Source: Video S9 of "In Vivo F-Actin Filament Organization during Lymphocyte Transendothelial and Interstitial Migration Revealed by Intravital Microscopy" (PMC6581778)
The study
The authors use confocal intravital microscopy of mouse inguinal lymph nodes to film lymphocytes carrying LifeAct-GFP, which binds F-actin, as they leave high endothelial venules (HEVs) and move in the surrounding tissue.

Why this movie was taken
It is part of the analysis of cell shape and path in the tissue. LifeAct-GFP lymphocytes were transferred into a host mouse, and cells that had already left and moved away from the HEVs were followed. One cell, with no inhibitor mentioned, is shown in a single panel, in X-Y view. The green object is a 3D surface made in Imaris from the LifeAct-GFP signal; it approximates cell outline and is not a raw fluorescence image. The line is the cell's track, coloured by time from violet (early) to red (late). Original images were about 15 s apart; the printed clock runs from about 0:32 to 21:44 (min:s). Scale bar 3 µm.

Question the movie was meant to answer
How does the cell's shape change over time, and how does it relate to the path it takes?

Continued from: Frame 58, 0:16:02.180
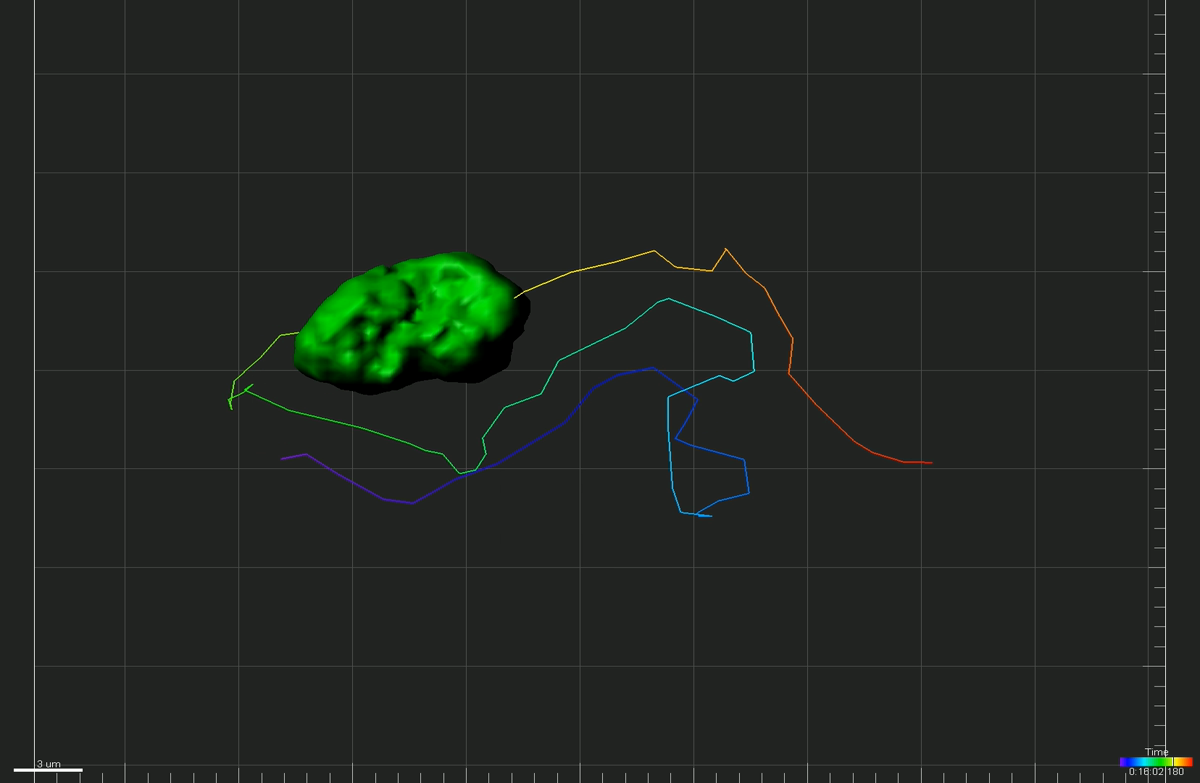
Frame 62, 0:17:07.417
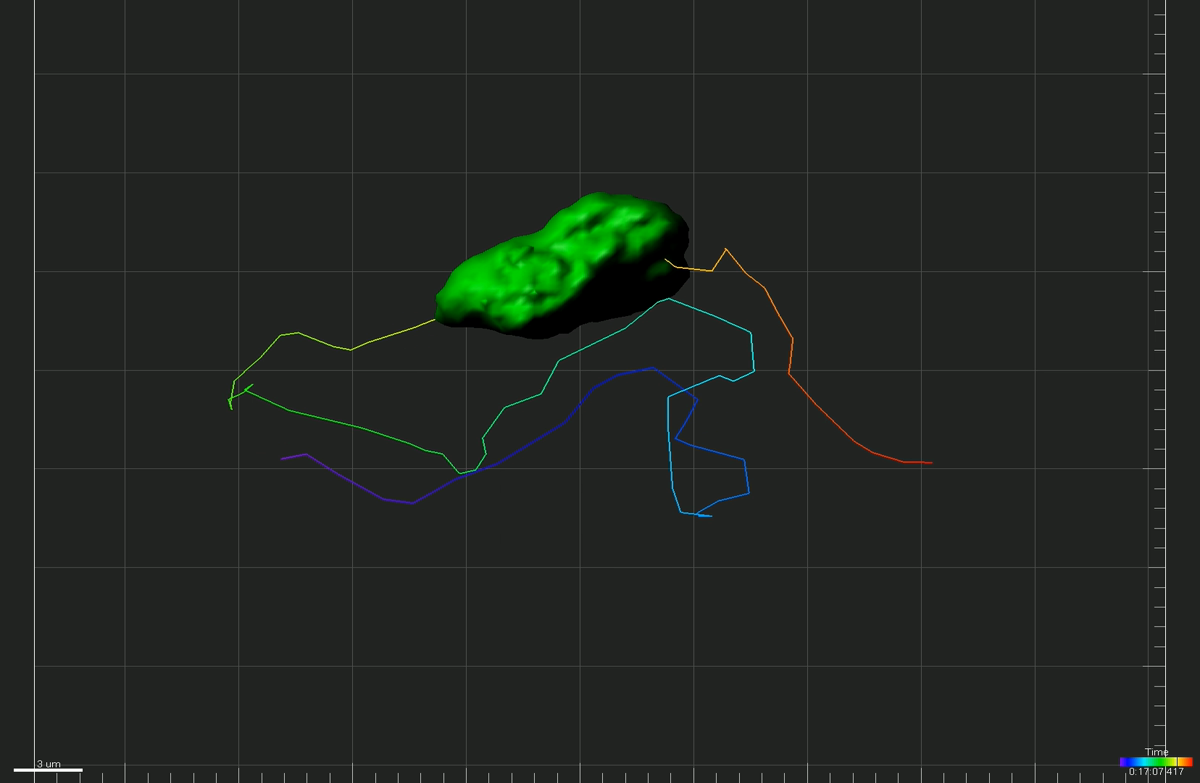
The lymphocyte is keeping its return direction for over a minute, remodelling its front without turning back: its centre moved about 7.5 µm, near 7 µm/min on average. In the first 33 s its rear narrowed to a tail while the front spread into a blunt face about 7 µm wide, and the pace eased to about 6 µm/min. One corner of that face then pushed out about 3 µm in 16 s, stretching the cell from about 10.5 to 12 µm.

In the last 16 s this pointed lobe widened into a rounded front, the bulge on the opposite flank shrank, and the tail became blunt as it advanced about 2 µm. The centre quickened to about 9 µm/min. The companion X-Z view shows that the cell also moved 3 to 4 µm in depth over this interval, so these X-Y speeds are somewhat low.

Rac/Arp2/3-driven growth probably sustained the corner, while myosin II contraction emptied the tail and flank into it. A gap between neighbours could equally have selected that corner. The cell is again long while moving fast, so coordination between front and rear matters more than length. The track ahead bends away from the side where this lobe grew.

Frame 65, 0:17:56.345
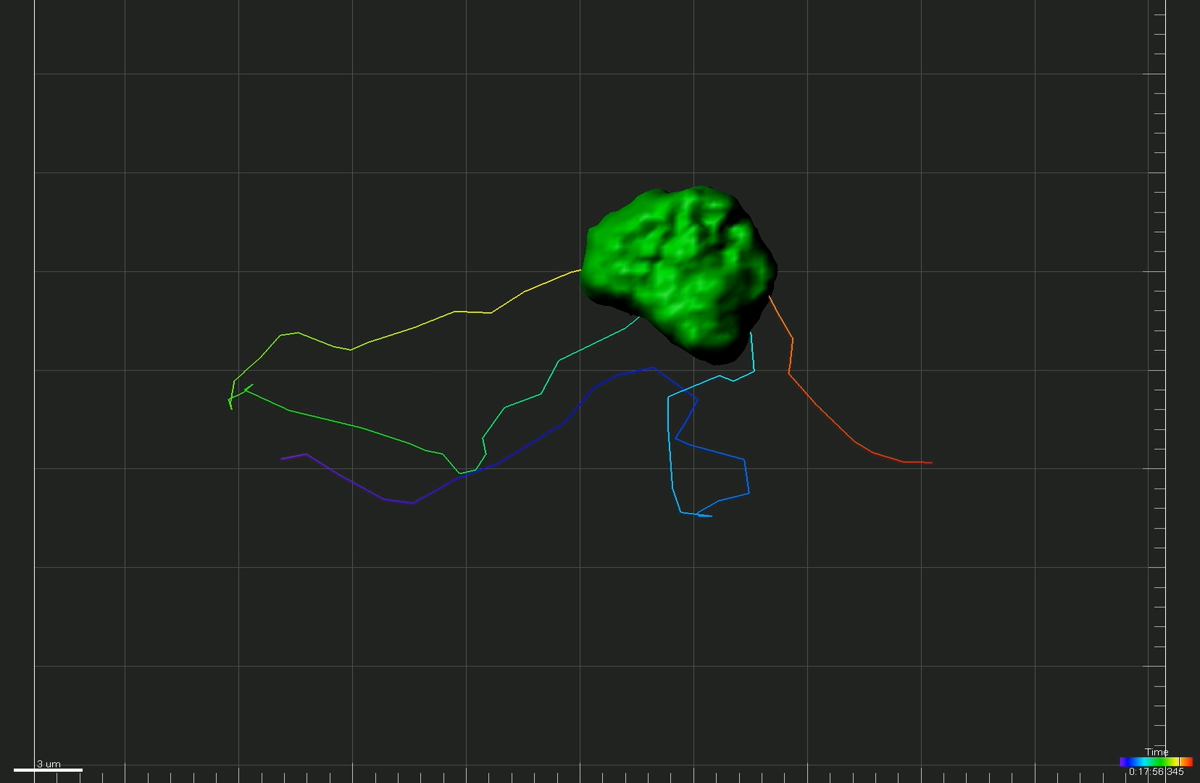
The lymphocyte is starting the bend its track makes next, pulling in its tail and pushing a new lobe out sideways. In the first 16 s it splayed into several ends: the rear narrowed to a point, the front divided into two blunt bulges, and a lobe grew about 1.5 µm from the flank facing the earlier loop. That lobe then withdrew while the leading bulge kept advancing and the tail followed about 2.5 µm.

In the last 16 s the front nearly stopped, the tail was absorbed, and a new lobe about 3 µm long emerged on the same side but farther forward, leaving a compact body about 8 by 9.5 µm.

Myosin II contraction probably forced rear cytoplasm into that lobe, with local Rac/Arp2/3 activity or a gap between neighbours setting its position. The centre eased from about 9 to 7 µm/min while the cell splayed, and slowed to about 5 only as it rounded up, so shortening again accompanies a turn rather than fast travel. The lobe points toward the coming path, but could still be transient.

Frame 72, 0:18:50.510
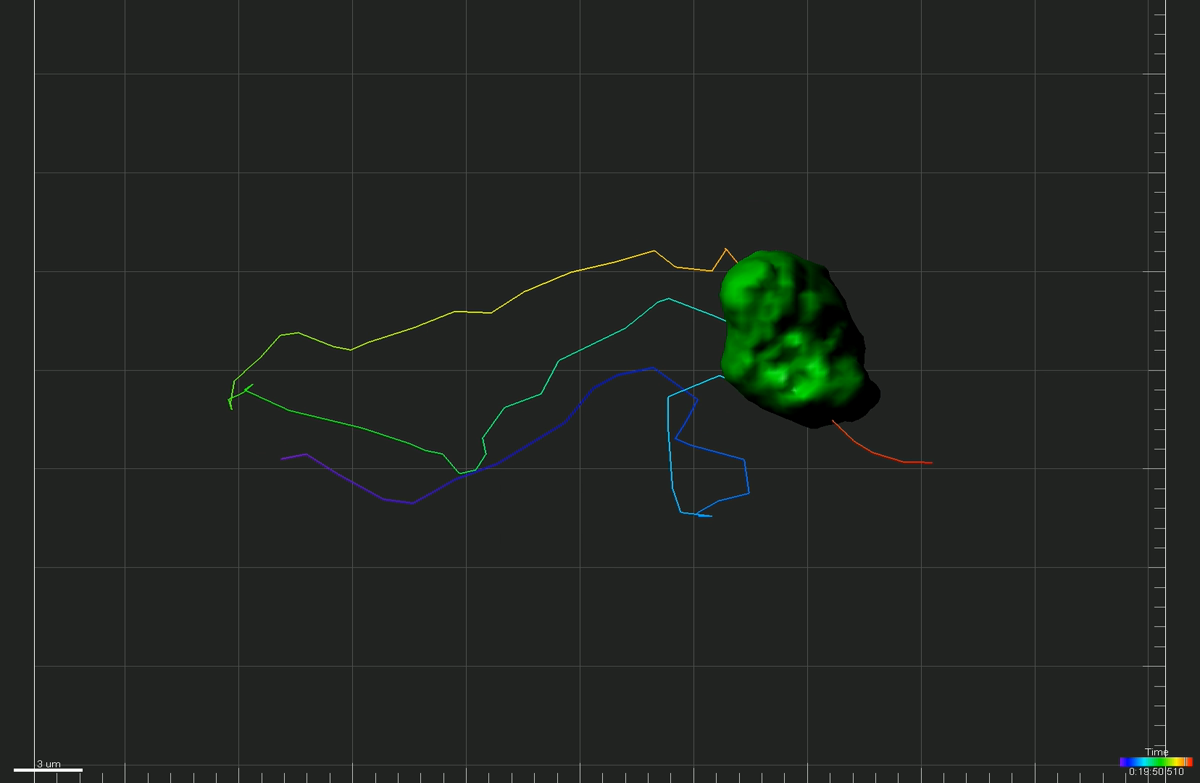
The lymphocyte has finished the bend at its second attempt and is moving out along its final path (the frame's own clock reads 19:50, so this took about 114 s). The lobe seen at 17:56 was transient. It gained under 1 µm while a knob rose on the opposite flank and the tail stayed pointed. By 18:29 the lobe and tail had both pulled in, leaving a compact body about 8 by 10 µm that had shifted slightly away from the turn in X-Y. The companion X-Z view shows that it also moved 2 to 3 µm in depth over these 33 s and then began to move back, so the bend is also a reversal in depth.

By 19:01 a new lobe about 3 µm wide had emerged farther forward, toward the coming path. It then merged into a broad front as the rear followed. Myosin II contraction probably emptied the failed lobe, while Rac/Arp2/3-driven growth, or a wider gap between neighbours, favoured the new one.

The centre made only about 3.5 µm of net headway in X-Y by 19:18, then quickened to roughly 5 to 6 µm/min as front and rear advanced together and the body lengthened to nearly 10 µm. A small knob at the leading corner may be the next protrusion.

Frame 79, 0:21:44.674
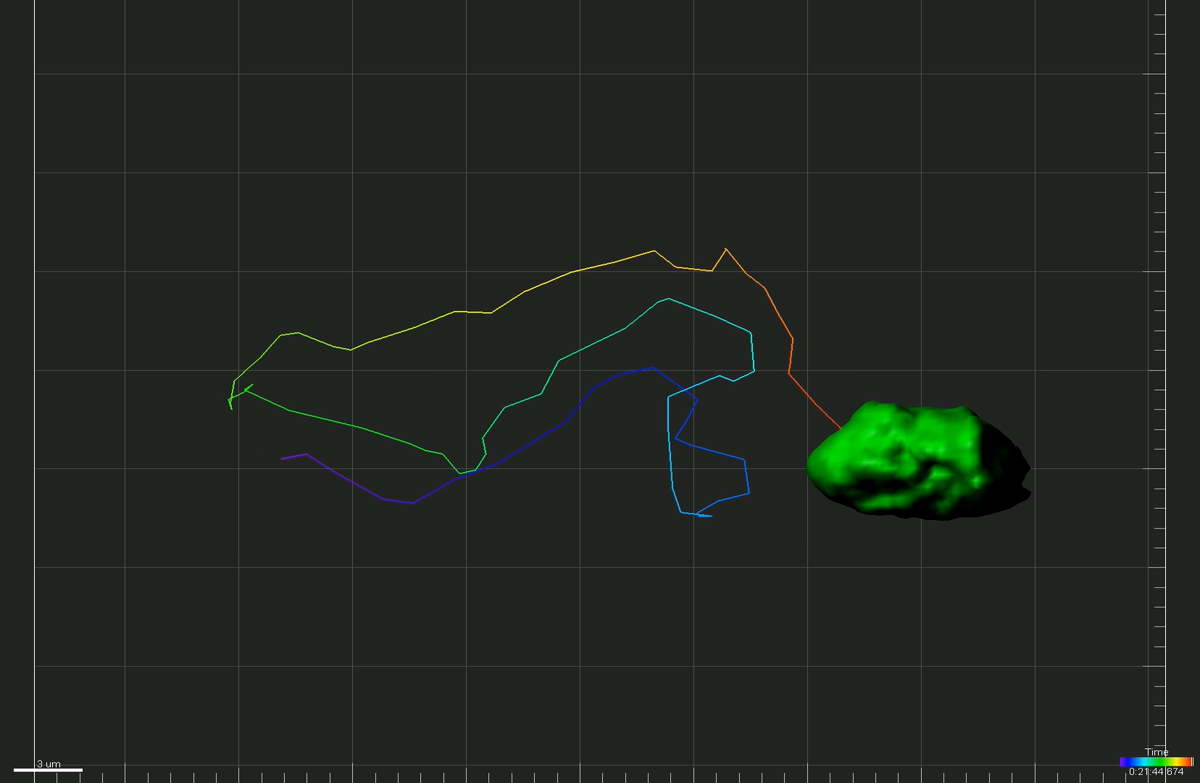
The lymphocyte tries one more side protrusion, drops it, and ends the movie on its final path, slowing. The leading knob seen at 19:50 did not persist. Instead a lobe about 2 µm wide grew from the flank facing the earlier loops and lasted into the next frame, while the centre advanced only about 2 µm in 33 s.

In the next 16 s that lobe withdrew and a narrow front shot out nearly 4 µm, stretching the cell to about 11 µm. It then sharpened to a point and swung onto the path. The centre quickened to about 8 µm/min for 33 s, then slowed to about 5 and finally to about 2.5 as the rear corner pulled in, leaving an ovoid about 10 by 6 µm. Myosin II probably emptied the side lobe into a front sustained by Rac/Arp2/3, though a gap opening between neighbours could also have guided it.

Overall, the cell covered roughly 115 µm in X-Y but ended only about 26 µm from its start. Shape predicts its path loosely: it turns by choosing among competing lobes, and travels fastest when one front dominates and the rear follows.

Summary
The lymphocyte advances through lymph node tissue by a stretch-and-retract cycle. It extends a front, probably by Rac/Arp2/3-driven actin growth, then draws in its rear, probably by myosin II contraction. The rendered surface shows only the outline, so these molecular roles come from other work (PMC4865483). The cell polarised from a compact shape and ran forward (0:32 to 2:26). It then stalled in a turn, where lobes competed (3:15 to about 6:15). It headed back with repeated changes of front (6:31 to 12:30), crossing and then running beside its first route, and paused and rounded up about 6 µm from its start (by 13:35). A new knob became the front (14:40 to 16:02) and led a sustained second run outward, which also carried the cell several micrometres in depth. The cell bent at the second attempt (17:56 to 19:50) and ended as a slowing, smooth ovoid (21:44). It covered roughly 115 µm in X-Y, averaging between 5 and 5.5 µm/min, but finished only about 26 µm from its start. T cells in the lymph node paracortex average more than 10 µm/min (PMC4865483), so this is a slow cell or a much-turning one.

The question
The movie answers this partly. The cell's shape changes within 15 to 30 s, between compact (0:32, 13:35), multi-lobed (14:40), broad-fronted with a tail (1:54) and ovoid (16:02, 21:44). Turns go with competing lobes, and the one that wins sets the new direction; the cell tended to turn more sharply when less elongated (rank correlation about -0.4). Length predicts speed only weakly (about 0.36 over 78 steps): the cell was over 13 µm long while nearly stationary just before 4:20, but about 12 µm long while fast at 11:57. Travel was quickest, 12 to 13 µm/min, when a dominant front and the rear advanced together (2:10, 9:14, 12:14), though this is partly built into how a centre is measured. This is one cell, sampled coarsely; the X-Z view shows movement in depth that X-Y speeds miss, so the link is suggestive.

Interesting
1. The cell makes many lobes and keeps few, even losing some that faced the coming path (17:56). This could be local sampling of gaps or chemokine. I am confident of the turnover, but not of its cause. In migrating dendritic cells, microtubule loss in protrusions far from the organising centre triggers RhoA-driven retraction (PMC7265309), which could choose the losers here. Imaging Rac, RhoA or microtubule reporters with labelled neighbours, with and without CCR7, would test it.

2. A waist stayed in about the same place in the tissue while the front enlarged beyond it (1:37 to 1:54). The cell had been about 7 µm wide at that spot 16 s earlier, which argues against a ready-made narrow gap and favours a contractile cortical ring or a neighbour pressing in; confidence is low. Nuclear and neighbour labels, plus a myosin II reporter, would separate these.

3. The cell's return path ran within about 4 µm of its first route for most of its length, less than the cell's own width, and it doubled back near its start; the second run out kept 5 to 8 µm away. Reticular fibres or persistent gaps may guide it, or it may be chance; confidence is low. Tracking many cells in 3D against labelled fibroblastic reticular cells, compared with randomised paths, would test this.

